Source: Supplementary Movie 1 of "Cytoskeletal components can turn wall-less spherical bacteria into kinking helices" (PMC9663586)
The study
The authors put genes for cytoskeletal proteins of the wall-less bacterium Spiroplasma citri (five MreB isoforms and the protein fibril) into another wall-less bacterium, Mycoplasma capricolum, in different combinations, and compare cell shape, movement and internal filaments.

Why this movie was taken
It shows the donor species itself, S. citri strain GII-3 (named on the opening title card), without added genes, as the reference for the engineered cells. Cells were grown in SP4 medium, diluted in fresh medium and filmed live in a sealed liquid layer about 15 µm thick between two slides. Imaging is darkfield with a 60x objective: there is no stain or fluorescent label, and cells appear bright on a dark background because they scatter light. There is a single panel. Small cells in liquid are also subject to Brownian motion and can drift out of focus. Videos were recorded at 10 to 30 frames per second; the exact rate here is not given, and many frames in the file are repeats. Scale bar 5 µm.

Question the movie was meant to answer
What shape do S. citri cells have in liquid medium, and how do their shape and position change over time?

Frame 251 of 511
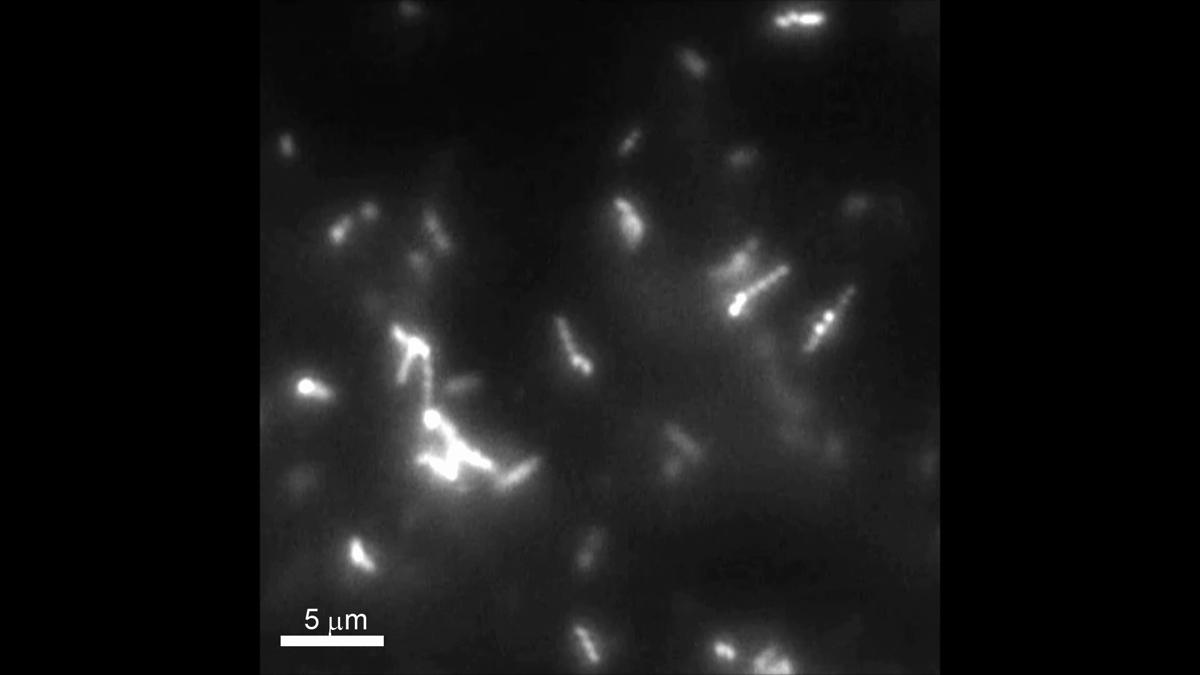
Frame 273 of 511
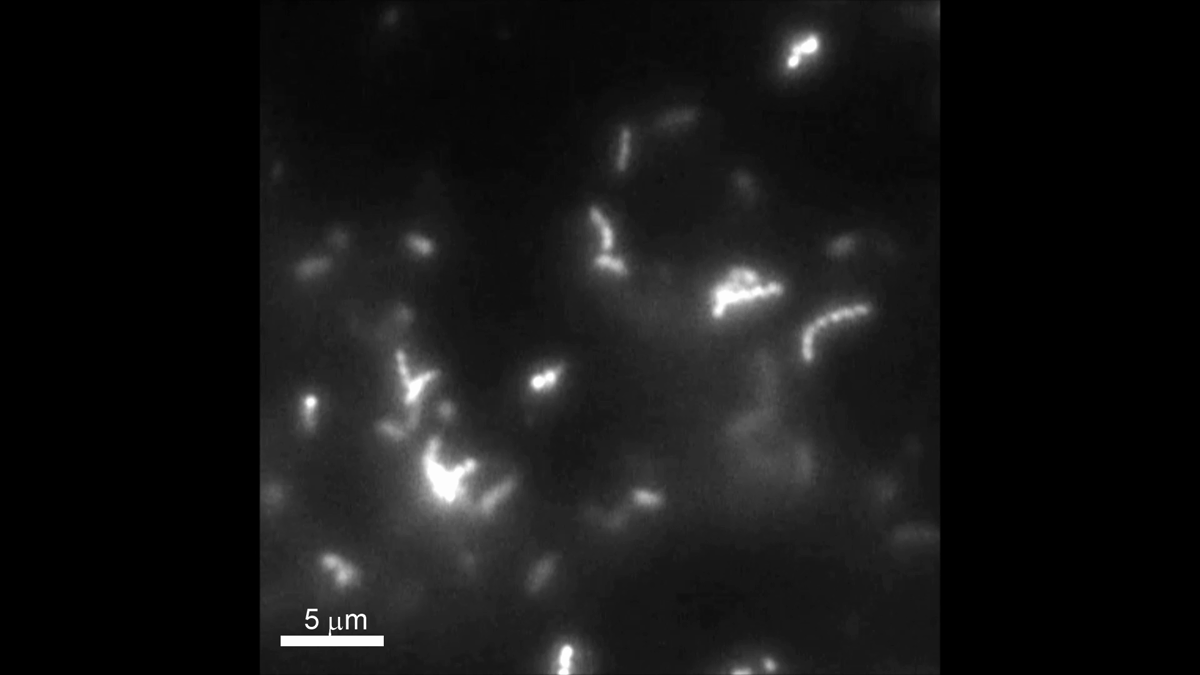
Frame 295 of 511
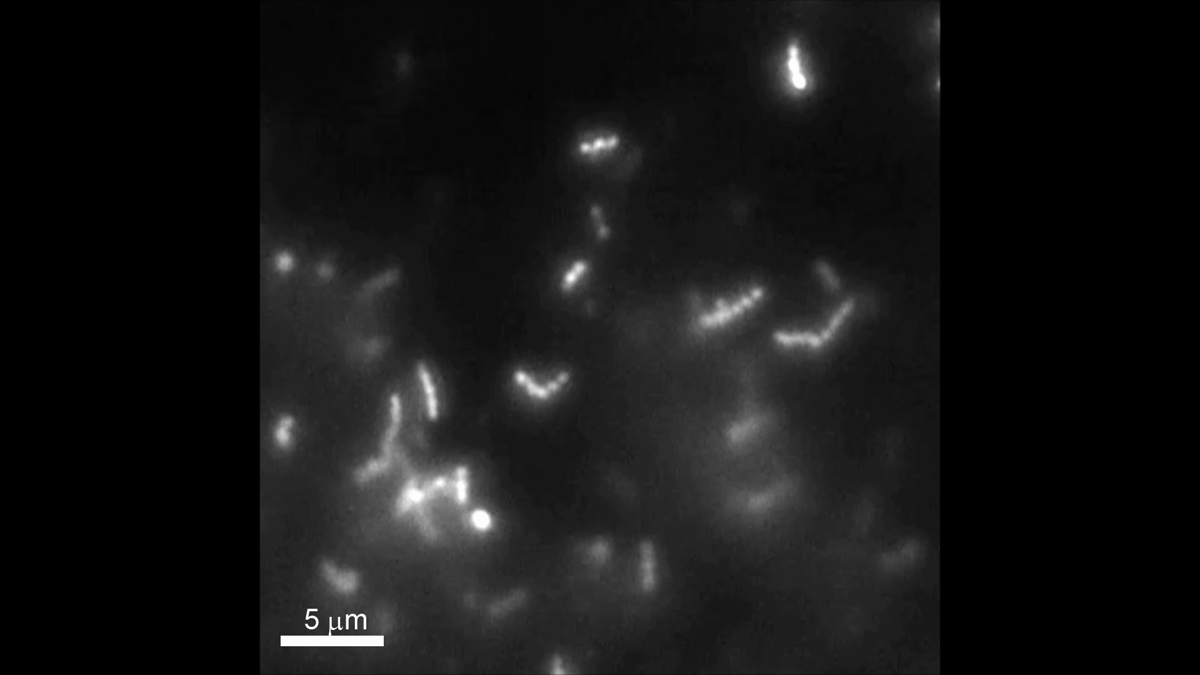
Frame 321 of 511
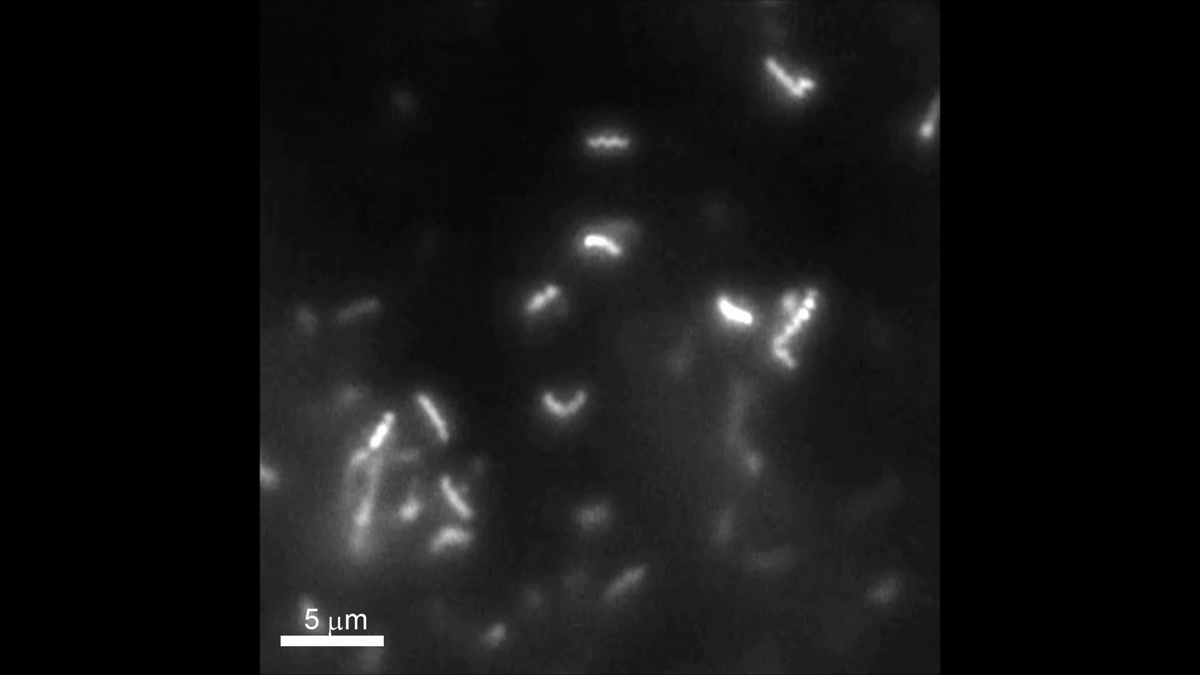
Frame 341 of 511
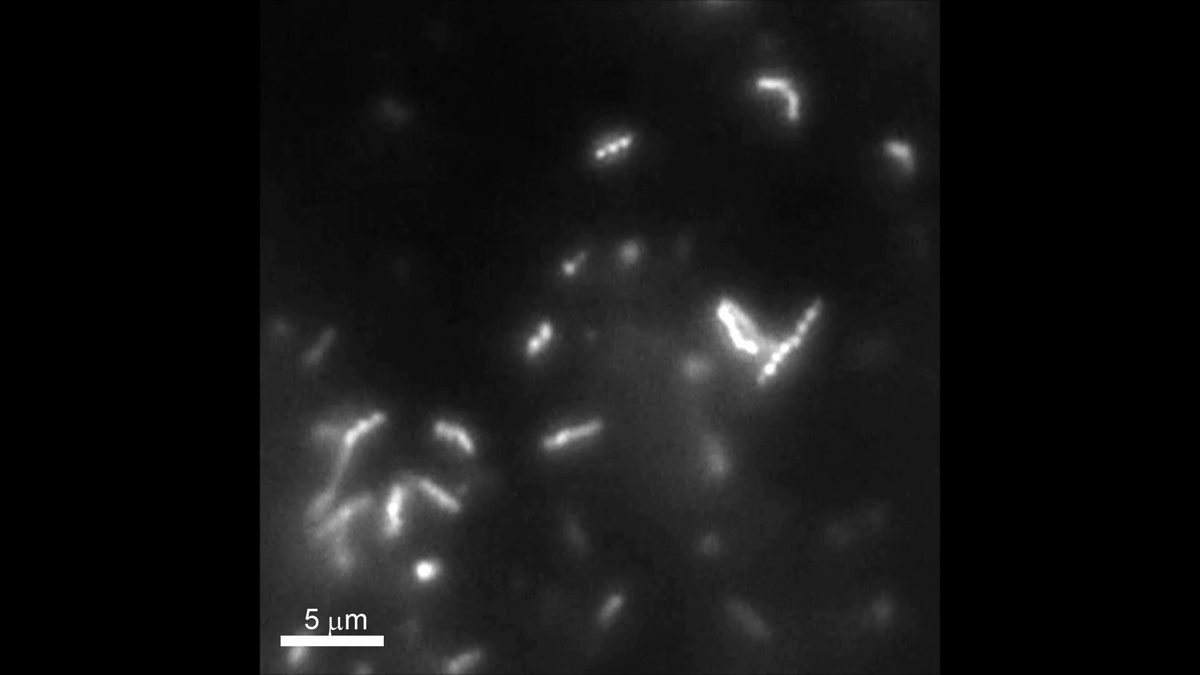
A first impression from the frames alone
One cell keeps refolding at the same mid-body hinge, down to tight V and U shapes. Seen: this cell forms an L (251), a compact two-lobed body (273-277), a shallow V (295), a compact form (307), a U (321), a nearly straight rod (341), an L (365), an unequal U (423-427), an L (438-452) and a V (511). The fold returns close to mid-body and sometimes brings the arms almost alongside each other. The change from a rod of about 3.5 µm to a U spanning about 2 µm is too large for rolling alone. Known: published Spiroplasma kinks are junctions between left- and right-handed segments that travel along the body. Inference: a site that stays put and folds this tightly looks more like a soft hinge. It could be a constriction before division, two daughter cells still joined end to end, or a gap in the fibril-MreB ribbon. A handedness switch pinned at mid-body is also possible.

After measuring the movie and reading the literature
A bacterium keeps bending near its middle
One short Spiroplasma citri cell bends again and again, usually near the middle of its body, but this is a single cell, its bend is not fixed at one point, and the movie cannot show whether it is a soft joint or the ordinary travelling kink.

The tests that would settle the cause could not be run: handedness was not resolved, the movie ends before any division, and a brightness dip at the fold had only two usable images. What follows concerns one cell.

Spiroplasma citri swims by sending a switch of helix handedness along its body; the junction appears as a bend, or kink. The first reader saw one short cell that kept bending near its middle and suggested a soft hinge.

The cell was tracked through 121 distinct images. I fitted a two-arm rod and kept images lying roughly in the focal plane. In frames 199-445 it is bent in 36 of 47. The fold lies at a median 0.44 of body length from the nearer end, with a median inner angle of 113 degrees. A neighbour of matched length folds at 0.29 and 135 degrees; three longer helices fold at 0.30-0.37 and 134-149 degrees. In simulated cells an evenly placed fold gave 0.35 and one fixed at 0.43 gave 0.40, though their length was not matched. In-plane shapes run from straight (316) to about 75-80 degrees (427, 352), so rolling of a rigid bent body is not enough.

Much speaks against a fixed hinge. Folds at 0.25-0.32 occur (393, 336, 451), and some shapes seem to have two bends. The cell is bent no more often than the right helix (0.77 in both). Angles below 90 degrees are as frequent in the upper-right helix (2 of 12 against 6 of 36). Its hinge shifts between images as much as the matched neighbour's (0.20 and 0.22 µm). Its position range overlaps that of the right helix. The finding narrows to a mid-body bias in 1 of 5 bending cells.

The likeliest cause is the ordinary kink, often present and perhaps paused. In the same strain, Boudet et al. describe waiting times between kink pairs and variation between cells, largely in thicker medium. At the reported 12 µm/s a freely moving kink should leave mid-body within one or two images, if the interval is near 80-90 ms as in Fig. 2.

The main rival is a doublet about to divide: each arm, about 1.2 µm, matches free short cells (1.27 and 1.02 µm) that seldom bend (1 of 45 and 4 of 28), and constriction is a proposed division mode. No separation is seen.

The paper describes kinks here, but I found no fold position or angle in the passages and figures checked. Two key division papers were not readable.

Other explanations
1. Pre-division doublet, or two unit helices joined by a soft joint (about 0.25). For: arms of about 1.2 µm (half of 2.46) match two free short cells (1.27 and 1.02 µm), which seldom bend (1 of 45 and 4 of 28 in-plane images); a review cites Garnier et al. for division of S. citri by constriction. Against: no separation seen; off-centre and possible second bends; hinge not fixed; the matched-length neighbour folds off-centre; one of the short cells does bend sometimes. Short cells may also be too short to show a bend at this resolution.

2. Gap or weak place in the fibril-MreB ribbon (about 0.05). The movie carries no information on the ribbon.

3. Rolling or tilt of a permanently bent body (about 0.06 as full explanation). Tilt explains many compact shapes, but in-plane images range from straight (316) and 151 deg (314) to 74-81 deg (427, 352).

4. Two separate cells overlapping by chance (about 0.04). Against: the arms stay joined while drifting and turning through 121 tracked images. Another rod touches or overlaps the cell in about 140-201, so identity before 199 is uncertain.

Passive bending of a flexible helix by Brownian motion was not separated from active kinking; a peer reviewer raised this doubt about the kinks in general.

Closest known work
Nearest: PMC6244147 (passages opened): S. citri GII-3 in SP4; kinks in cells under 4 µm, rarely two at once, waiting times between kink pairs, large variation between cells; kink analysis largely in 1% methylcellulose. Left as new: only a measured mid-body bias of fold position in one cell, which I did not find in the passages read.
PMC7609405 (passages opened): review; twitching, bending and flexing are known modes; kinks begin at the tapered end; division by constriction (citing Garnier 1981, 1984) or Y shape. No bending at a division site in the passages read.
PMC4981714 (passages opened): Y-shaped longitudinal division in S. poulsonii and S. citri; three arms, so different.
PMC8432965, PMC5289999, PMC9710875: passages opened; travelling kinks, tip polarity, reconstitution; no pinned mid-body fold in the passages read.
Not readable: Garnier 1981 and 1984 (PMC216085, PMC215373). Not read: Shaevitz 2005, Gilad 2003, Nakane 2020, so whether they describe paused kinks or mid-body flexing is unchecked.

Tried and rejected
Loose two-arm fit: degenerate on straight or contaminated images; replaced by bounded fits with neighbours masked. Straight cells fitted as two collinear arms gave false angles under 30 deg; these were reclassified in a check. Three-arm fit to count second kinks: started, not carried through, so second bends are by eye. Brightness dip: 2 straight focal images, no test. Hinge travel: 10 focal pairs, median 0.20 µm, same as matched cell, so no support for pinning in this cell in particular. Simulation: body length not matched. Frames 99-128: 5 bent images, hinge median 0.46; possibly the same cell, but identity is broken at about 140-201, so not counted. Handedness was not measured.

